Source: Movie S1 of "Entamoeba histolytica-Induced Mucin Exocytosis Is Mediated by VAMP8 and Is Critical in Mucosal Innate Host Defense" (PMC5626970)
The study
The authors ask how colonic goblet cells release MUC2 mucin, at rest and on contact with the parasite Entamoeba histolytica, and test what the vesicle SNARE protein VAMP8 does in it, using a human goblet-like cell line and mice.

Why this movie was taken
It is the untreated condition, with no parasite added, filmed for comparison with infected cells. Live LS174T cells (human colonic adenocarcinoma, goblet cell phenotype) were transiently transfected with two constructs. Green is pHluorin-VAMP8, VAMP8 carrying a pH-sensitive GFP that faces the granule interior; it is dimmer at acidic granule pH and brighter at the near-neutral pH outside the cell. Red is mRuby2-MUC2CK, a MUC2 mucin reporter. Blue is CellMask far red, labelling the plasma membrane. Single merged panel, confocal microscope, 37°C. Scale bar 5 µm. A white arrow is drawn on the frames; the caption does not explain it. No clock is printed, and the frame interval and duration of this movie are not stated.

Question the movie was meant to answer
Where are VAMP8 and MUC2 in an unstimulated cell, and how do their position and signal behave over time?

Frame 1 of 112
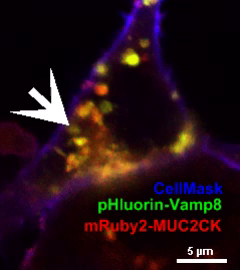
The goblet-like cell stores MUC2 in membrane-bound granules and releases it by fusing them with the plasma membrane. In goblet cells generally, MUC2 is assembled in the ER and Golgi, then packed densely in acidic, calcium-rich granules; some are secreted slowly at rest, others in bursts on stimulation. Fusion requires a vesicle SNARE to pair with SNAREs on the target membrane, and VAMP8 is the candidate tested here. Because the pHluorin faces the granule lumen, a fusion pore opening to the outside should make it brighten abruptly at the cell edge, followed by spread or loss of the MUC2 reporter. This untreated cell shows the baseline.

At the start, the cell holds a stock of granules, mostly about 1 µm across, crowded around a large dark region that is probably the nucleus. Many carry both VAMP8 and MUC2, but in varying proportions: one is MUC2-rich, while a neighbour shows mainly VAMP8. This could reflect differences in cargo, VAMP8 content or luminal pH; some VAMP8 compartments may be endosomal. Several granules lie close to the CellMask-labelled membrane, including near the arrow, yet that membrane has little obvious VAMP8 along most of its length. One frame cannot show whether any granule is docked or fusing.

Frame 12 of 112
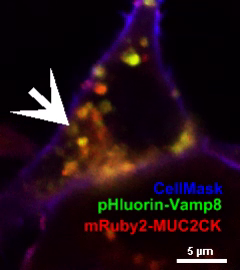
The resting cell is rearranging its granules without visibly releasing any. Below the arrow, a cluster carrying both VAMP8 and MUC2 draws together and shifts about 0.7 µm, mostly in the second half of this interval, opening a gap from the neighbouring VAMP8-bright granule. A thin VAMP8-positive process extending from this cluster toward the plasma membrane loses its clear attachment as the cluster moves away, but a faint strand still lies where it was. It may be a membrane tubule being pinched off, or one partly leaving the focal plane. Motor-driven transport along microtubules is a likely cause of the shift, though constrained drift would look similar.

By contrast, the MUC2-rich granule and its VAMP8-rich neighbour beside the nucleus barely move and keep their different marker proportions, so the two show no sign of mixing contents. The faint VAMP8 compartment at the arrow tip stays dim and becomes more diffuse. No granule at the cell edge flashes with pHluorin or loses its MUC2 abruptly, so there is no evidence of fusion yet; VAMP8 signal across the cell has already fallen by about a fifth, which could be bleaching.

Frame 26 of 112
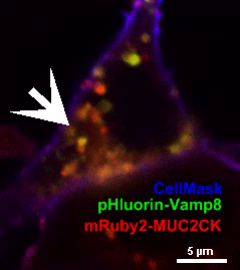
The resting cell keeps its mucin in storage while the membranes beside the nucleus continue to remodel. Along the nuclear edge below the arrow, a diffuse MUC2-rich strand gradually gives way to a small, compact MUC2 spot with little VAMP8 signal, which then stays nearly still. The strand may be Golgi or immature granule membrane condensing or budding off cargo, although a granule drifting into focus would look the same. Nearby, the VAMP8-rich and MUC2-rich parts of one cluster press into a tighter doublet but stay distinct.

At the tip of the cell's neck, a large VAMP8-bright body loses most of its signal over about ten frames while a fainter VAMP8 piece slides down beside the plasma membrane. The body probably moves or divides out of view, since it sits at the edge of the imaged field and dims without first flaring; release there cannot be judged.

Elsewhere, VAMP8 falls gradually in many compartments, including the two-part group at the corner where this cell meets its neighbour. MUC2 persists better in the bright granule beside the nucleus. Such widespread, graded loss fits pHluorin bleaching better than secretion, though luminal acidification could contribute.

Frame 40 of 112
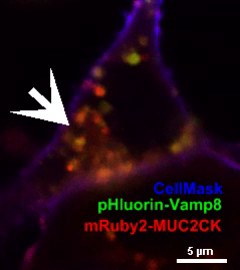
The resting cell continues to reshuffle its granules and their contents without visible release. Just inside the arrow tip, the compartment with a VAMP8-rich cap over a MUC2-richer base shortens, turns and broadens toward the plasma membrane, and its two markers become harder to tell apart. Two touching granules may be starting to merge, as immature secretory granules do in other cells, but a doublet rotating so that its parts overlap along the optical axis would look the same.

Next to the nucleus, the arched group separates: its mixed VAMP8–MUC2 limb draws away from the MUC2-rich limb, so these were probably neighbouring granules, not one continuous compartment. In the lower cluster, MUC2 stands out as a compact spot while the accompanying VAMP8-positive part shrinks.

VAMP8 keeps dimming gradually, even in compartments that hold their place, which still favours bleaching. No pHluorin flash or abrupt MUC2 loss appears at the cell edge, so proximity to the membrane alone is not producing detectable fusion.

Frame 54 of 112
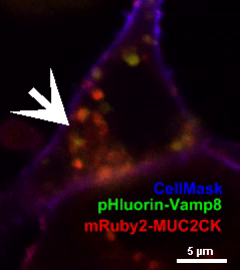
The resting cell sends a small VAMP8-positive carrier along its plasma membrane but does not visibly discharge a granule. In the cell's narrow neck, the carrier appears beside the membrane, travels about 1.5 µm toward the neck tip within roughly eight frames and then stops, while a nearby VAMP8–MUC2 granule moves about 0.5 µm to meet it. Directed travel followed by a halt suggests motor transport and then tethering, either of a secretory carrier or of a recycling endosome. Its pHluorin neither flares on arrival nor spreads sideways, so this is an approach, not demonstrated fusion.

In the lower cluster, the MUC2-rich body elongates, then rounds up and shifts about 0.7 µm inward, away from the nearest plasma membrane, with its remaining VAMP8 still along one side. The doublet inside the arrow tip becomes one compact body carrying both markers, which suits the possible merger noted earlier but does not exclude rotation. MUC2 looks dominant there largely because VAMP8 is fading in every compartment.

Beside the nucleus, the small MUC2 spot blends into the adjoining limb, while the bright MUC2 granule creeps about 0.4 µm toward this group. The VAMP8-rich compartment below the arrow dims and becomes irregular without first flaring.

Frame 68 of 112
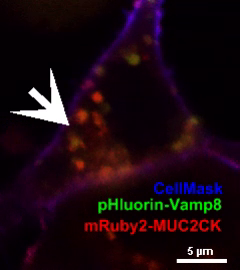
The resting cell extends a VAMP8-positive membrane compartment along its edge and draws it back, with no clear discharge of MUC2. At the corner where the cell meets its neighbour, VAMP8 signal spreads about 1 µm as a short arc along the cell edge, lasts only a few frames, then withdraws into a compact spot that keeps brightening. A tubule or granule moving through focus is likeliest, because the brightening is gradual and the MUC2 signal rises with it. Fusion with lateral VAMP8 spread would look similar at first, but should lose MUC2; a slow pH rise remains possible.

In the neck, the VAMP8 carrier stays parked at the membrane beside its granule without flaring. Below the arrow, a faint VAMP8–MUC2 granule moves about 0.5 µm outward until it overlaps the CellMask-labelled edge, then also stays dim. Both may be tethered or docked, but neither shows an open fusion pore.

Deeper in, the arched MUC2 limb thins and partly breaks into smaller bodies, and a MUC2 spot emerges beside the VAMP8-rich cluster. The lower MUC2 body keeps VAMP8 along one side, so the two have not fully mixed. The body inside the arrow tip stays compact, consistent with merger but not proof.

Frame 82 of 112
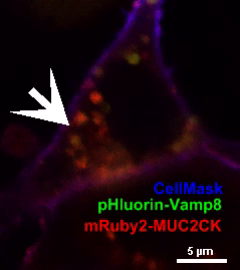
The resting cell withdraws one carrier from its membrane and still shows no burst of secretion. In the neck, the parked VAMP8 carrier leaves its granule, travels about 1.5 µm back the way it came and fades from view, so arrival at the membrane did not commit it to fusion. At the corner beside the neighbouring cell, the compact VAMP8 spot fades along with its MUC2, as a granule leaving focus would. The faint granule overlapping the plasma membrane below the arrow stays dim.

Just below the arrow tip, the VAMP8-rich group slowly loosens: its main part becomes a rounder body carrying both markers, while dimmer MUC2-containing pieces separate toward the lower granule. Adjacent granules moving apart would explain this, as would fission. The lower MUC2 body broadens and loses more MUC2 than its neighbours; it lies inside the cell and does not flare, so dispersal of its parts or defocus fits better than release.

Outside the cell, a round body about 3 µm wide with faint MUC2-reporter-like signal becomes clearer. CellMask outlines it, so it is a bleb or part of another cell, not free secreted mucin.

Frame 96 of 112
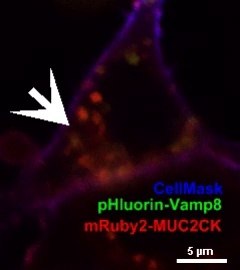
The resting cell keeps its MUC2 stored while the membrane-bounded body outside it slides along its edge. The body shifts almost 1 µm toward the cell's broad arm and comes to rest against the plasma membrane, retaining its CellMask outline. They touched in the same way at the start of the movie, so this is renewed contact, not a new outgrowth filling with mucin. A neighbouring cell's protrusion or an existing bleb would both fit, and contact alone does not show that the two are joined. The small granule near this contact stays dim, with no pHluorin flash.

At the tip of the neck, VAMP8 signal brightens about threefold over several frames. The source lies at the edge of the imaged field, so a compartment moving into view is likelier than fusion, but fusion cannot be excluded there.

Inside, the body near the arrow tip moves about 0.5 µm toward the bright MUC2 granule but stays separate. The VAMP8-rich body and lower MUC2 body become dimmer and less distinct, without flaring. Along the membrane facing the neighbouring cell, two MUC2–VAMP8 bodies present from the beginning keep their places. Storage and local remodelling still describe this cell better than exocytosis.

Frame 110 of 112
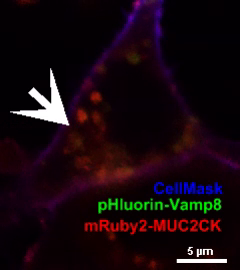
The resting cell still holds mucin granules inside, with no detectable burst of release. The two bright MUC2-rich granules inside the arrow tip and beside the nucleus stay separate and lose only a little signal, so their cargo is retained. Along the membrane facing the neighbouring cell, the two MUC2–VAMP8 bodies remain distinct, so this store also stays in place. The lower MUC2 body becomes more irregular, and the neighbouring VAMP8-rich body fades without flaring, as bleaching or defocus would produce.

Outside, the membrane-bounded body becomes more angular and slides about another 1 µm along the cell edge. Because it keeps its own CellMask outline while moving relative to this cell, a neighbouring cell's protrusion is more likely than a bleb filling from this one, though a connection outside the plane is possible. The small granule near this contact stays dim.

Slow or small-scale secretion could escape this single plane, particularly as pHluorin dims.

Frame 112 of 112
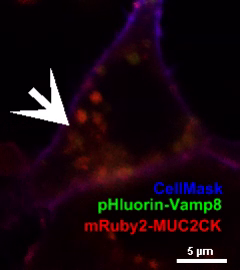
The resting cell does not visibly change over these last two frames. It still holds its MUC2: the two bright granules, inside the arrow tip and beside the nucleus, keep their place, separation and signal. The lower MUC2 body and the band facing the neighbouring cell alter only slightly in outline, no more than flicker. The small granule at the plasma membrane neither flashes nor empties.

Across the movie, VAMP8 and MUC2 share many compartments in varying proportions. These jostle, separate and change shape. One VAMP8 carrier ran along the neck membrane, paused and left again, and at the corner VAMP8 briefly extended along the edge and withdrew; neither was accompanied by clear MUC2 loss. An untreated cell therefore brings VAMP8 compartments to its membrane without demonstrated fusion, probably because docking, priming or a calcium trigger is limiting; the movie cannot tell which. In other colonic goblet-like cells, calcium-sensitive KChIP3 on granules restrains baseline mucin release [PMC6167051]. LS174T cells do secrete at rest [PMC4830554], so with an unknown frame interval and fading pHluorin, brief or slow release could have been missed. Shared location also does not show that VAMP8 is needed.

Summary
Goblet cells store MUC2 in granules and release it when vesicle and plasma-membrane SNAREs drive fusion. pHluorin-VAMP8 should brighten when a granule opens to the neutral outside. Times are frame numbers, because the interval is unknown.

At frame 1, this resting cell holds many granules around its probable nucleus, with VAMP8 and MUC2 together in varying proportions. By frame 12 the lower cluster has shifted about 0.7 µm, and its VAMP8-positive process is reduced to a faint strand. Between frames 40 and 68, a doublet inside the arrow tip becomes one compact body, through merger or rotation, and the MUC2-rich granule near the nucleus shifts by under 1 µm. From about frame 42 to 50, a small VAMP8 carrier runs 1.5 µm along the neck membrane; it parks there, then retraces its path by about 77. Around frames 58 to 62, VAMP8 extends briefly along the edge beside the neighbouring cell, then withdraws. Neither episode shows clear MUC2 loss. A body outside the cell, touching it at frame 1 and again by 96, has its own CellMask outline, so it is a bleb or part of another cell, not free mucin.

Across the cell, VAMP8 signal falls by about 85%, while the bright MUC2 granule near the nucleus loses about 45%; the lower MUC2 body loses more as it broadens. I saw no demonstrable exocytosis. Smooth loss in every compartment fits bleaching best, but acidification could add to VAMP8's fall. In insulin-secreting cells mRuby2 bleached faster than pHluorin [PMC4474633], so the difference between markers here depends on illumination and does not settle it.

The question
In this unstimulated cell, VAMP8 and MUC2 share many internal compartments, some close to the plasma membrane, but a few are dominated by one marker (frame 1). Most shift by a micrometre or less and rearrange with their neighbours (frames 26, 68, 96); a small VAMP8 carrier visits the membrane and leaves (frames 42–77). VAMP8 declines gradually overall, with no abrupt flash tied to MUC2 loss, and two bright MUC2 granules remain at frame 112. In the paper's infected-cell movie, by contrast, VAMP8 around one large MUC2-containing body rises several-fold and stays bright as MUC2 and CellMask fade.

The movie answers the question partly. Location and the lack of a detectable burst are fairly clear in this cell and plane. Slow or brief secretion, luminal pH and VAMP8's necessity are not resolved. VAMP8 knockdown does impair constitutive mucin release from LS174T cells [PMC6754373]. The arrow probably marks the granule group at its tip, since the infected movie's arrow marks the VAMP8–MUC2 body, but the caption does not say so.

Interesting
1. Some granules show strong pHluorin signal at rest, notably the neck granule at frame 1, although pHluorin is nearly dark in intact acidic granules of insulin-secreting cells [PMC4474633]. They may be less acidic, immature or simply VAMP8-rich. Variation is clear; its cause is uncertain. Calibrated luminal pH, bafilomycin and a pH-insensitive VAMP8 tag would separate these.

2. The neck carrier reaches the membrane, waits about 20 frames and departs, and the corner VAMP8 arc lasts about five. Tethering without fusion, or endosomal recycling, would explain the first; a tubule or focus change the second. The movements are clear, their identity is not. Faster imaging in TIRF with Rab11 and syntaxin markers would test them.

3. A patch beside the upper MUC2 granule combines CellMask and MUC2-reporter signal with little VAMP8, and persists from frame 1 to 112. It could be surface-held mucin, endocytosed membrane or a carrier using another SNARE. Confidence is low: the whole CellMask outline shows faint signal in the MUC2 channel, so bleed-through is possible. Single-label controls, surface MUC2 staining without permeabilisation and VAMP8 knockout would test it.

